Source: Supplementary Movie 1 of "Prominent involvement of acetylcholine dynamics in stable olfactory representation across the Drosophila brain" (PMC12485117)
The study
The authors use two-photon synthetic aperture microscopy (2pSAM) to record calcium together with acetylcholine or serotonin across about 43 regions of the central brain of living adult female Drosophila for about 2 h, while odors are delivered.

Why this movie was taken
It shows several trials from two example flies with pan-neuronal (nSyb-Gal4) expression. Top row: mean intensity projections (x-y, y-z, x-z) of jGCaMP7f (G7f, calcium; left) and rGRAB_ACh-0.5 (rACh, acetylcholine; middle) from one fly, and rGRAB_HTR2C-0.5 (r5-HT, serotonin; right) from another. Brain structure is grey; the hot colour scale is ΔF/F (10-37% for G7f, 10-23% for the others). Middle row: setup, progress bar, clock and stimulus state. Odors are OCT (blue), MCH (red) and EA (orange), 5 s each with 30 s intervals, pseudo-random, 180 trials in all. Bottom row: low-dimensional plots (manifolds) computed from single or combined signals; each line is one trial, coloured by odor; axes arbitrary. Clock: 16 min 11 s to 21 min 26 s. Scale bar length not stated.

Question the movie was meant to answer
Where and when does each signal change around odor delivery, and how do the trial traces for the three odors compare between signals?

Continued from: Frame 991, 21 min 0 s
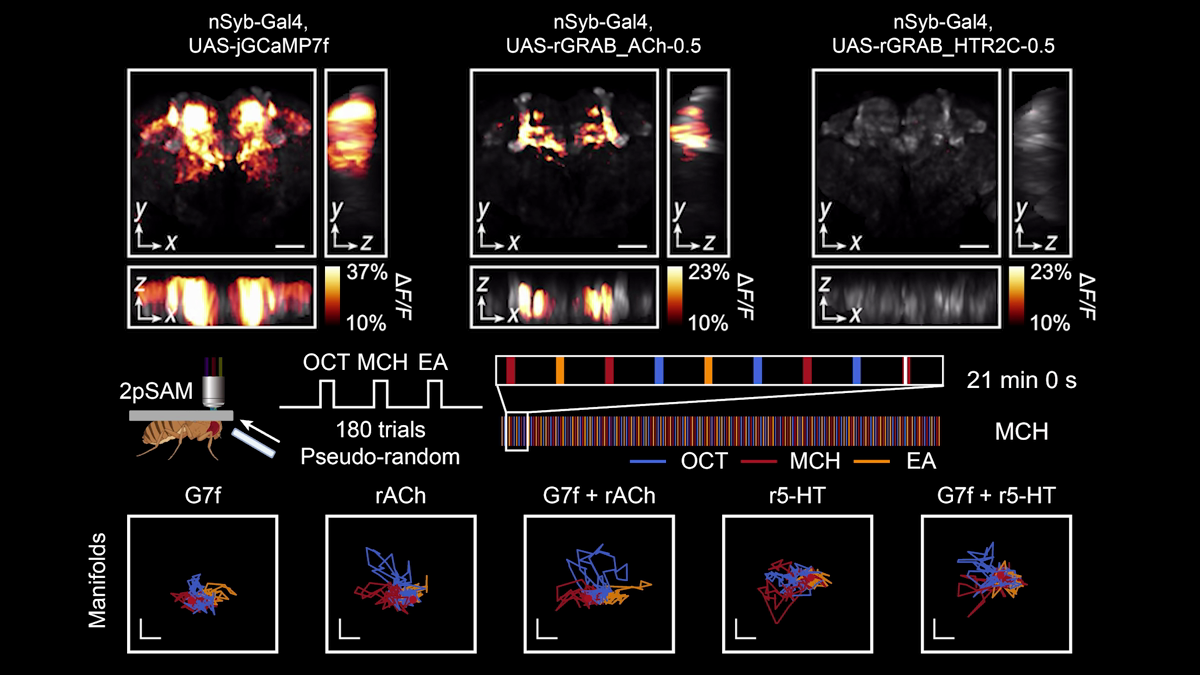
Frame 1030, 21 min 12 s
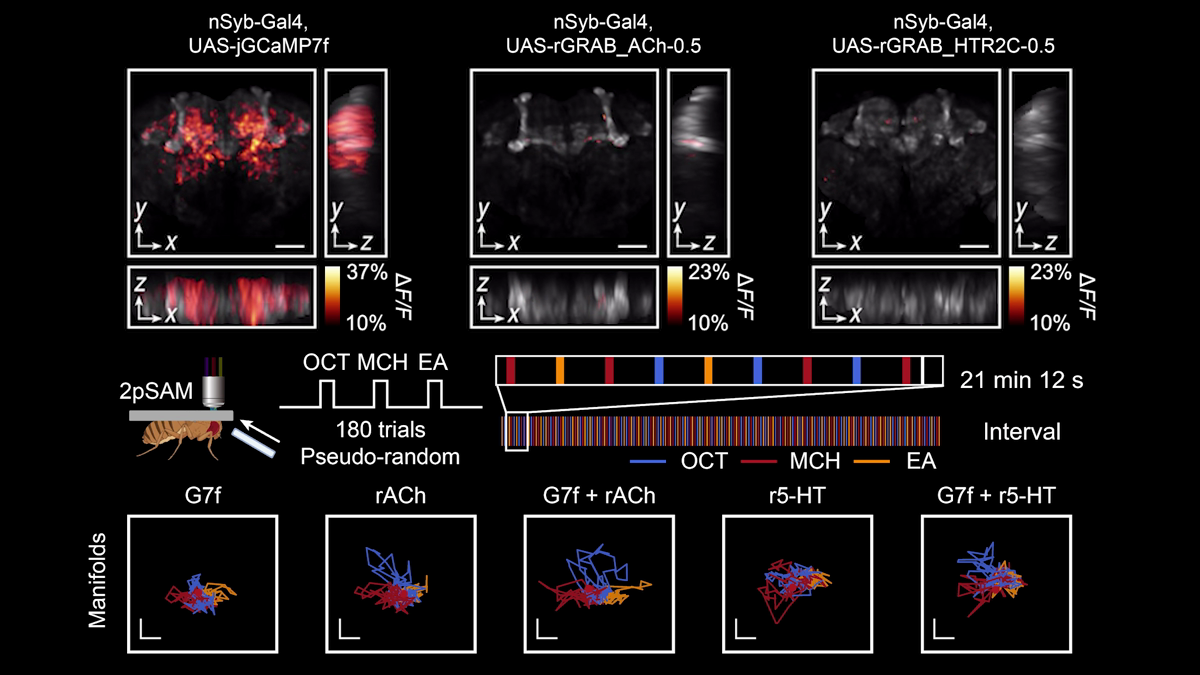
The brain winds down from the fourth MCH pulse, and serotonin does respond in the other fly, only weakly and slightly late. Calcium and acetylcholine are already falling at 21 min 2 s with MCH still on, consistent with adaptation and inhibition. By 21 min 4 s acetylcholine remains as faint patches shared between the medial lobes and the vertical-lobe bases, and by 21 min 12 s as specks, as expected when Kenyon cell release stops and acetylcholinesterase clears the rest.

Calcium instead settles onto a dorsal and midline plateau, with a slight regrowth near the midline at 21 min 6 s and a slow decline after. The strong response thus rides on a persistent state, probably arousal or movement, with displacement still possible.

Small dorsomedial serotonin patches appear from about 21 min 0 s, less than a second later than in the third MCH trial. They peak near 21 min 2 s at about half that trial's extent and fade by about 21 min 10 s. A reduced, slightly delayed response fits habituation or changed state.

The calcium and calcium-acetylcholine traces moved farther out on the MCH side as calcium fell, restoring some repeatability, while serotonin alone stays in the overlapping region.

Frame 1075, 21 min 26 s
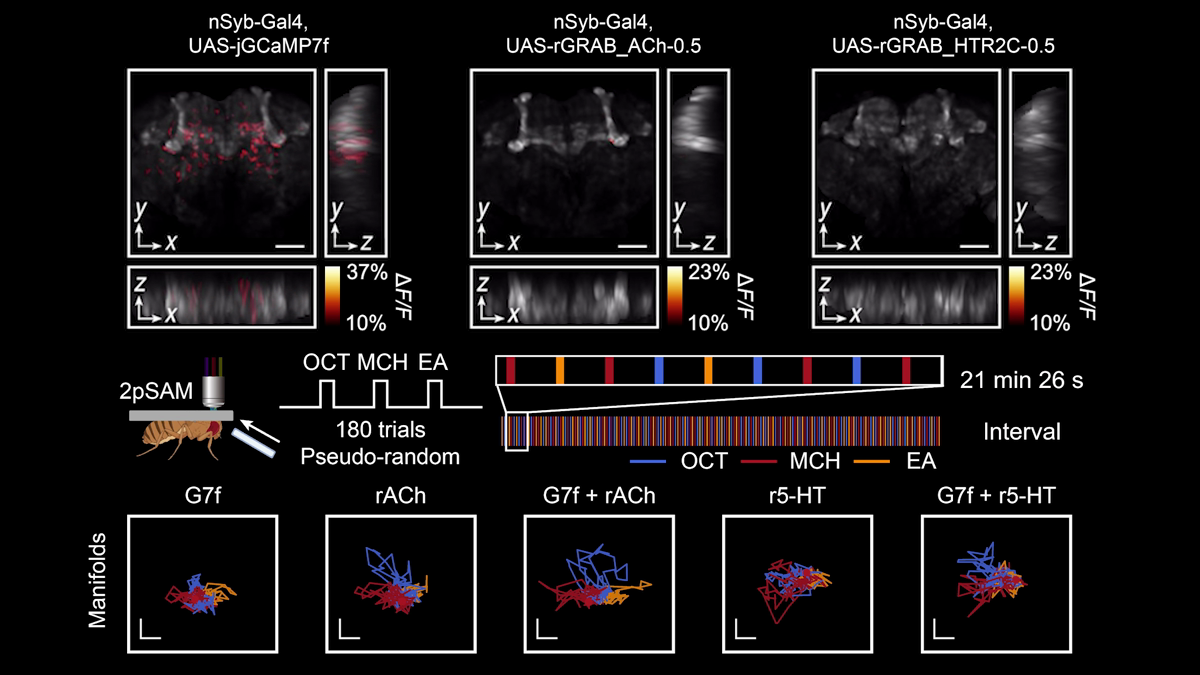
The calcium fly's brain finally leaves most of its raised state, which had lasted about two minutes. With no odor present, calcium falls quickly until about 21 min 19 s, then more slowly to dim dorsal and midline patches, without the rebounds seen after OCT. This should be far longer than jGCaMP7f unbinding takes, so the activity itself is probably subsiding as arousal or movement wanes; slow relaxation of a displaced brain could look similar. Acetylcholine stays near baseline apart from specks, and serotonin in the other fly is quiet, so the remaining calcium is not matched by detectable lobe acetylcholine release.

The traces barely change. Across nine trials, calcium alone sends MCH and EA to opposite sides and all three OCT trials the same third way, most consistently of the five plots. Adding acetylcholine lengthens OCT's excursions and keeps the three groups apart, although acetylcholine alone separates the last OCT less well. Serotonin alone overlaps heavily for MCH and OCT, while EA stays near rest, matching its weak serotonin signal; adding calcium spreads OCT from MCH. With two to four trials per odor and arbitrary axes, this suggests odor separation but cannot establish how well each signal does it.

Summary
Odor pulses reach the central brain through largely cholinergic pathways from antenna to mushroom body and lateral horn, while a few widely branching neurons supply serotonin. The brain starts near rest (16 min 11 s). The first five pulses raise calcium within about 2 s in dorsal neuropil flanking the vertical lobes. It fades with odor still on, probably through adaptation and inhibition. Acetylcholine rises with or just after calcium in the medial lobes and at the vertical-lobe bases, probably from Kenyon cells, and usually clears within seconds of odor end. In the other fly, dorsomedial serotonin usually peaks 2 to 8 s after onset and can outlast the odor by more than 10 s. The second OCT pulse (19 min 14 s) breaks the pattern: calcium is dim and scattered while acetylcholine is as strong as before. From about 19 min 24 s the calcium fly enters a raised-calcium state that waxes and wanes, with an odorless surge at 20 min 21 s, and largely subsides by 21 min 26 s. Arousal or movement could cause it; displacement of the brain remains possible, since the structural image is fixed. Serotonin responses weaken in the last two trials.

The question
Where and when is answered fairly clearly for these flies, at the display thresholds. Calcium usually comes first in dorsal and midline neuropil, acetylcholine follows in mushroom body lobes, and serotonin peaks last dorsomedially (18 min 7 s), although with the first MCH pulse it began as early as calcium (16 min 19 s). Serotonin's order is inferred across flies. Odor separation is answered only partly. By 21 min 26 s, calcium traces place MCH and EA on opposite sides and OCT in a third, repeated direction; adding acetylcholine lengthens OCT's excursions, although all odors overlap near rest. Serotonin alone overlaps heavily for MCH and OCT; adding calcium helps. Four MCH, three OCT and two EA trials on arbitrary axes cannot quantify this.

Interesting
First, calcium and lobe acetylcholine can part in both directions: acetylcholine is strong with weak calcium at the second OCT, and calcium surges without lobe-wide acetylcholine before the third (20 min 21 s), yet both rebound after the third OCT (20 min 30 s). The calcium trace still leaves on the OCT side in each OCT trial. Arousal or movement may change calcium largely outside the axes separating odors. Confidence is moderate for the mismatch, low for the cause. Filming behavior and co-imaging a calcium-insensitive fluorophore would separate activity from displacement.

Second, serotonin is strongest with MCH, moderate then halved over the first two OCT pulses, weak or absent with EA (16 min 57 s; 18 min 44 s), and later reduced for MCH and absent for OCT. This could mean odor-selective recruitment plus habituation or state change; confidence is low. Randomized longer blocks, imaging serotonergic neurons and blocking the serotonin transporter would test recruitment and clearance.

Third, acetylcholine sometimes persists in the medial lobes after leaving the vertical-lobe bases (17 min 32 s; 18 min 7 s), but after the first MCH pulse the bases and vertical lobes outlast the medial lobes (16 min 24 s). Which Kenyon cells release, and how strongly, may therefore vary by trial, rather than each compartment having a fixed clearance. Confidence is low to moderate, since projections superimpose depths. Expressing the sensor in single Kenyon cell classes, with and without acetylcholinesterase inhibition, would test this.

